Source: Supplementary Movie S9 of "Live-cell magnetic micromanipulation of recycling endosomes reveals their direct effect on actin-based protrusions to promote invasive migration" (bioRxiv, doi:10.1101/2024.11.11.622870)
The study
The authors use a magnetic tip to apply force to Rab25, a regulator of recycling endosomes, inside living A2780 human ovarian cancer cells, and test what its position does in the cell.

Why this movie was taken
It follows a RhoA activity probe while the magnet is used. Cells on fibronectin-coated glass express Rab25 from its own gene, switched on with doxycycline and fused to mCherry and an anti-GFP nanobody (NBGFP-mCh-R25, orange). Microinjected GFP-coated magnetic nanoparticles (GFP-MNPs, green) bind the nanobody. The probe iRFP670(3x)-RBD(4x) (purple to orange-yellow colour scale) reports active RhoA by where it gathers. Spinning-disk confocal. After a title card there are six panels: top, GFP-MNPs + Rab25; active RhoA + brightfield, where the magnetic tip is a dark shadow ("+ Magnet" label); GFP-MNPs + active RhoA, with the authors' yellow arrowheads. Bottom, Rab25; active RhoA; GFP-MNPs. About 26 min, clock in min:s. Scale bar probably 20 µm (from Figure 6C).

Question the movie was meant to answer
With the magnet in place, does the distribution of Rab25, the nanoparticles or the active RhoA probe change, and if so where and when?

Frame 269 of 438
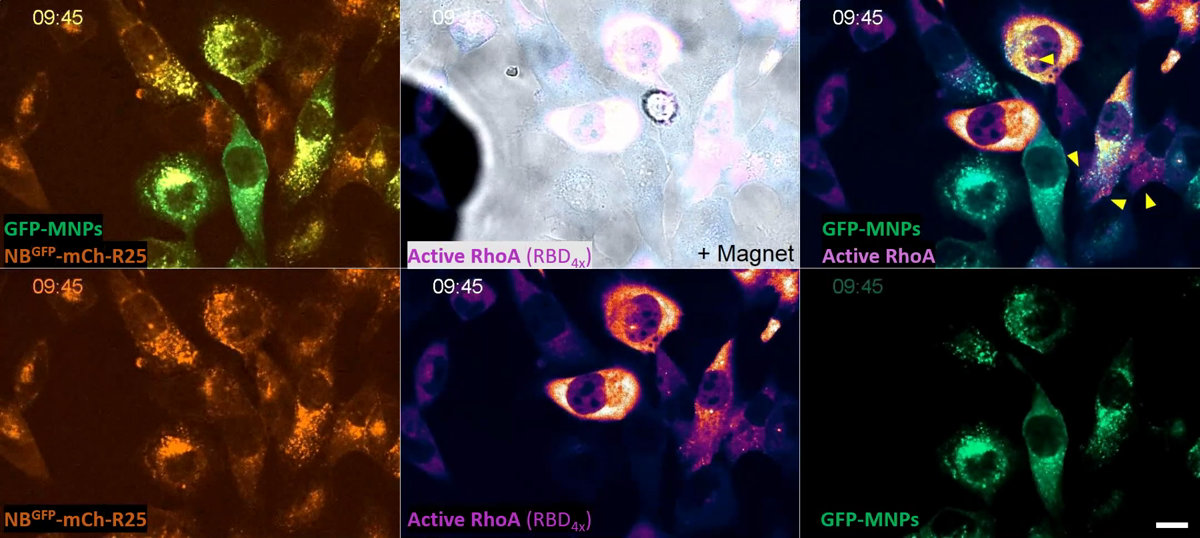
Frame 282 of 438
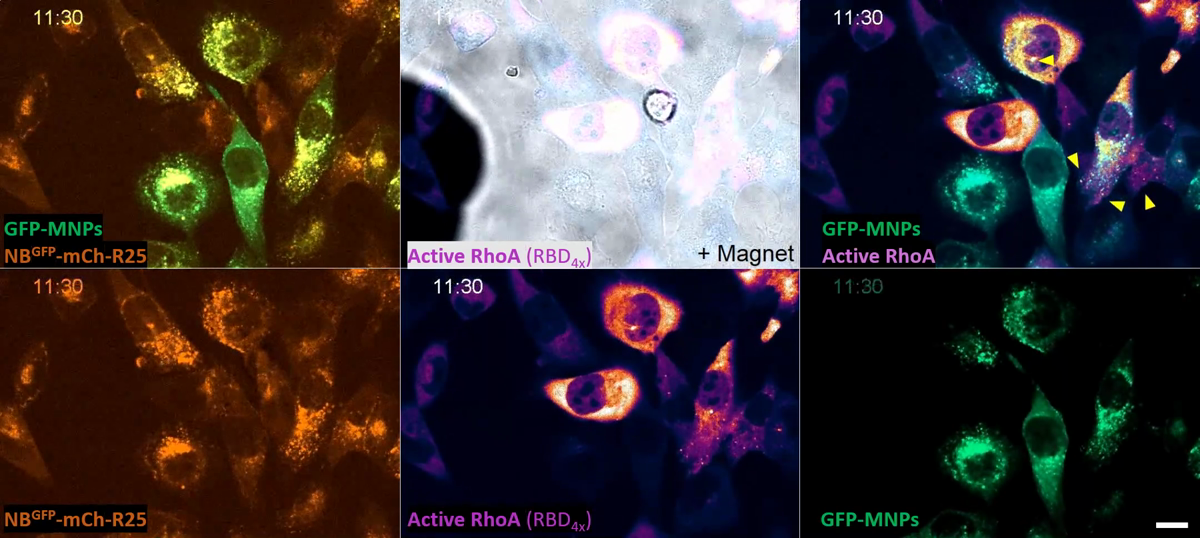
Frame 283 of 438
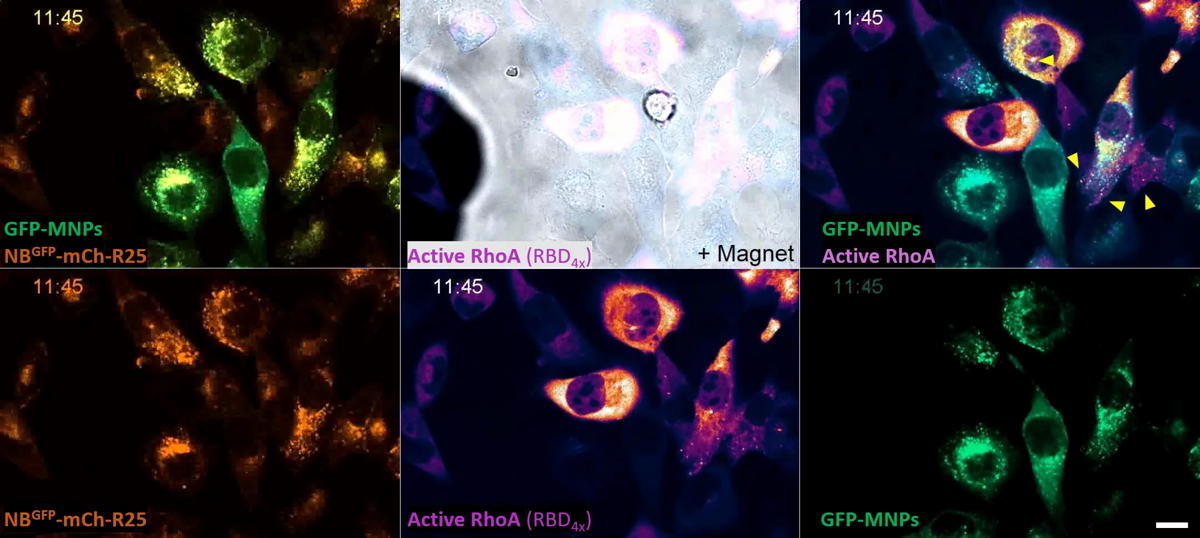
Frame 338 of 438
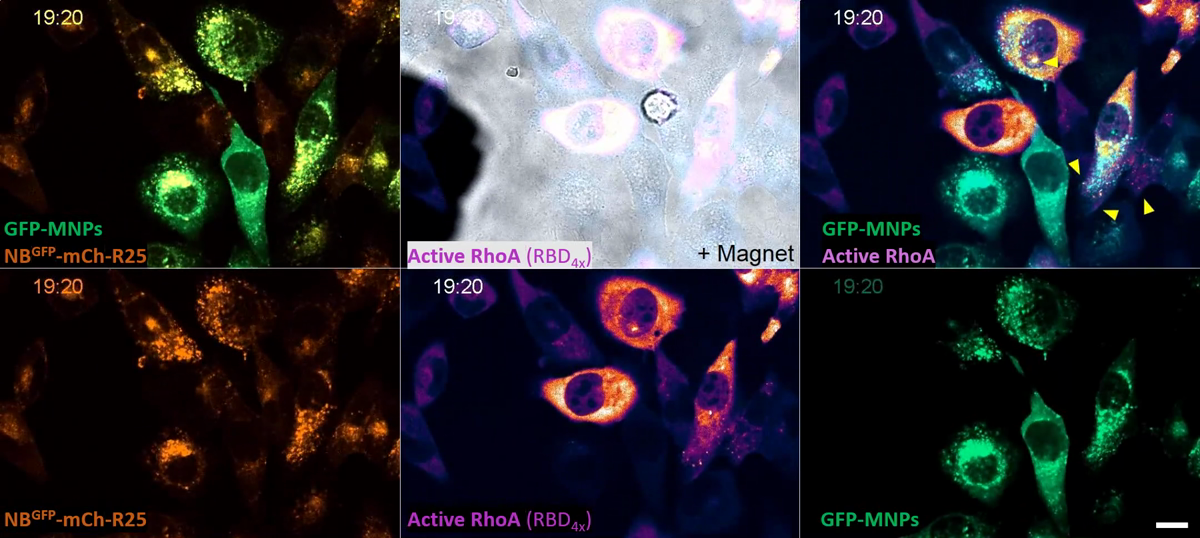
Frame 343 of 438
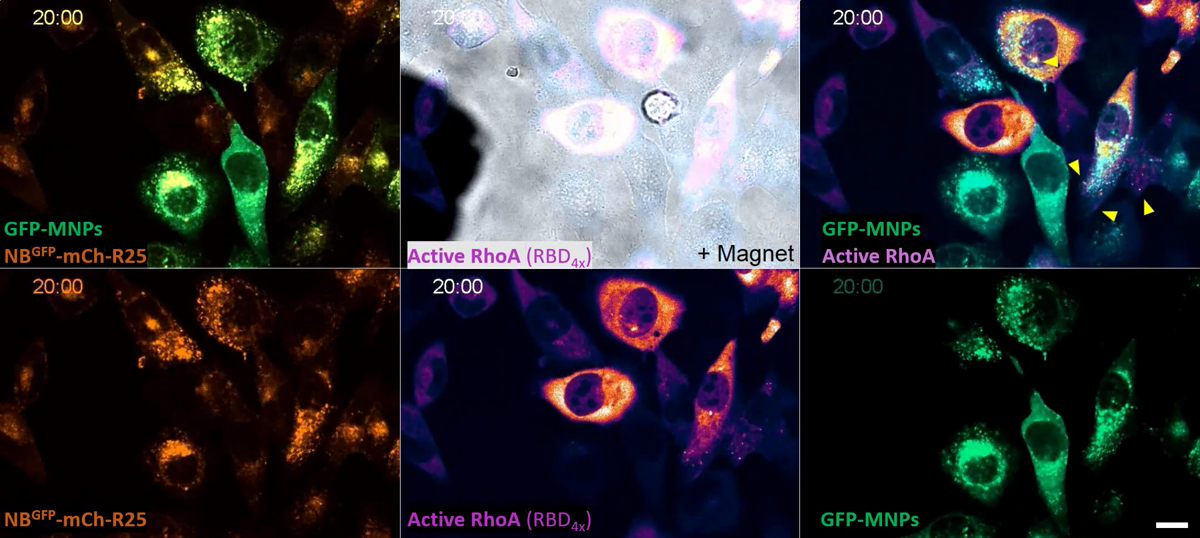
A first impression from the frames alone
A compact Rab25 compartment forms first, then gains particles, and only later the Rho probe. Seen: a faint compact Rab25 spot in this cell strengthens between about 09:45 and 19:20 and takes up particles. Clear local probe enrichment appears only from about 15:35, stays at the same place, and remains to the end. Known: recycling membranes often gather near the centrosome, and Rho-type RBD probes bind GTP-loaded RhoA, RhoB and RhoC. Inference: the order fits Rab25 membranes maturing into a site that recruits a Rho activator or carries RhoB, with a delay of several minutes. It is the only place where probe appears de novo at Rab25 while other probe signals fade, so general brightening does not explain it. The main rival is upward focus drift onto membranes above the nucleus, with weak probe simply crossing the detection threshold later than Rab25.

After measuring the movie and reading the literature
Rho probe trails Rab25 at one spot, unexplained
In one cell a compact spot over the nucleus shows Rab25 before the magnetic particles and the Rho probe, which rise together about 3-5 minutes later on the display; one event in a single optical section, with clipping, display resets and a possible plane change, cannot say whether a membrane matured and switched Rho on.

The decisive tests cannot be run: there are no raw z-stacks, no unclipped data, no diffuse far-red reference, and only one event. What follows is about 1 spot in 1 cell.

The spot is real. Rab25, probe and particle contrast rise from near baseline and stay in place to the end. The order is half right. On the display Rab25 does come first. In its core it is clipped, but in the least clipped ring (at most 9% of pixels clipped) it still leads the probe by 21-33 frames, about 3-5 min. Particles do not come before the probe: their 25, 50 and 75% points lie within five frames of each other. The near-equal first detection (frames 248-252) is not a fair counter-test, because Rab25 was already rising in the baseline.

Whether this order is biology cannot be told. The Rab25 black level is reset at frame 283, all channels jump at frame 344, and dim probe pixels are refreshed in bursts by compression. Half of the probe's outer-ring rise falls on the frame 344 jump.

I think a change of optical plane together with display is the likeliest cause, but the evidence is mixed. Nuclear sections shrink in 4 of 5 cells and grow in 1, at different times, with an approximate segmentation. The rim beside this nucleus is nearly flat while the spot first rises and grows mainly after frame 344; brightfield sharpness is flat too. The Methods do say that tip movement could cause re-focus, manually corrected. A plane shift through one uniform structure would not change the Rab25/probe ratio, so either display or a compartment with unlike parts must be added. Gathering of endosomes fits as well: the probe tracks Rab25 spot area (r = 0.95). A specific Rho-activation step is less favoured because the particles share the delay.

The reader's 'only place' stands so far as tested: of 5 cells, 1 shows it, 2 have earlier spots, and 2 were uninformative. In Movie S10 a perinuclear probe spot grows in 1 of 2 traced cells with little tagged, membrane-free Rab25 at it; that movie cannot test the order.

The paper reports and scores static Rab25/probe co-enrichment at the perinuclear compartment (Fig. 6A,B; Fig. S13). Fig. 6C uses this movie for other cells, and the legend does not mention this spot. Endosomal active Rho is known. New would be only the short order, in one event.

Seen: spot, Rab25 lead, tied probe and particles. Untested: cause, compartment identity, RhoB or any activator.

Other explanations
1. Compartment physically gathers or moves, bringing probe-poor Rab25 membranes first and a larger probe- and particle-bearing mass later (30%). For: Rab25 spot area grows from about 20 to 130 px, probe follows that area (r = 0.95), and particles and probe rise together. Against: no z information; r = 0.95 is between two rising curves.
2. True maturation with delayed recruitment of a Rho activator or RhoB (15%). For: the 3-5 min lag survives in the least clipped ring. Against: 1 event, display reset and plane jump inside the window, compression, no RhoB or activator marker; particles share the delay, which a Rho-specific step would not predict. RBD binds RhoA, B and C.
3. General brightening: not enough for the probe (nuclear background 0.039-0.041 throughout). It contributes to particles: diffuse GFP in another cell rises from 0.026 to 0.186.

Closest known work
Nearest: PMC12227070 (opened at passages), the published version: same probe, same Rab25 compartment, static co-enrichment and its dependence on Rab25. Left as new: only an apparent 3-5 min order at 1 spot.
PMC8445605 (passages): parent Rho probe, organelle-specific Rho at the Golgi after GEF recruitment; no Rab25.
PMC8044225 (passages): active Rho in Rab35/EHD1 recycling endosomes, 15% Rab11 overlap in Caco2; different Rab and cells.
PMC6646525 (passages): review of endosomal Rho including RhoB; no order.

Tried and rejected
Withdrawn from my first version: focus drift as the established cause; a lag of only 2-3 min; the tie at first detection as evidence against Rab25-first; a second de novo patch in the left-edge cell; a mis-read rim value at f205; calling the flank of the Rab25 spot unclipped.
Failed measures: nuclear labelling; ray-based nuclear radius in a check (centres drifted out of the weak, lower and left nuclei); a check returned nothing. A check's band threshold also failed in the lower cell at f344-350 and leaks in the weak and right cells, so its areas are approximate. Frame-to-frame increments correlate weakly (probe-particles r 0.26, probe-Rab25 0.04 without f344), which does not support shared steps from refocusing. S10 tracker values on arrowheads were not used.

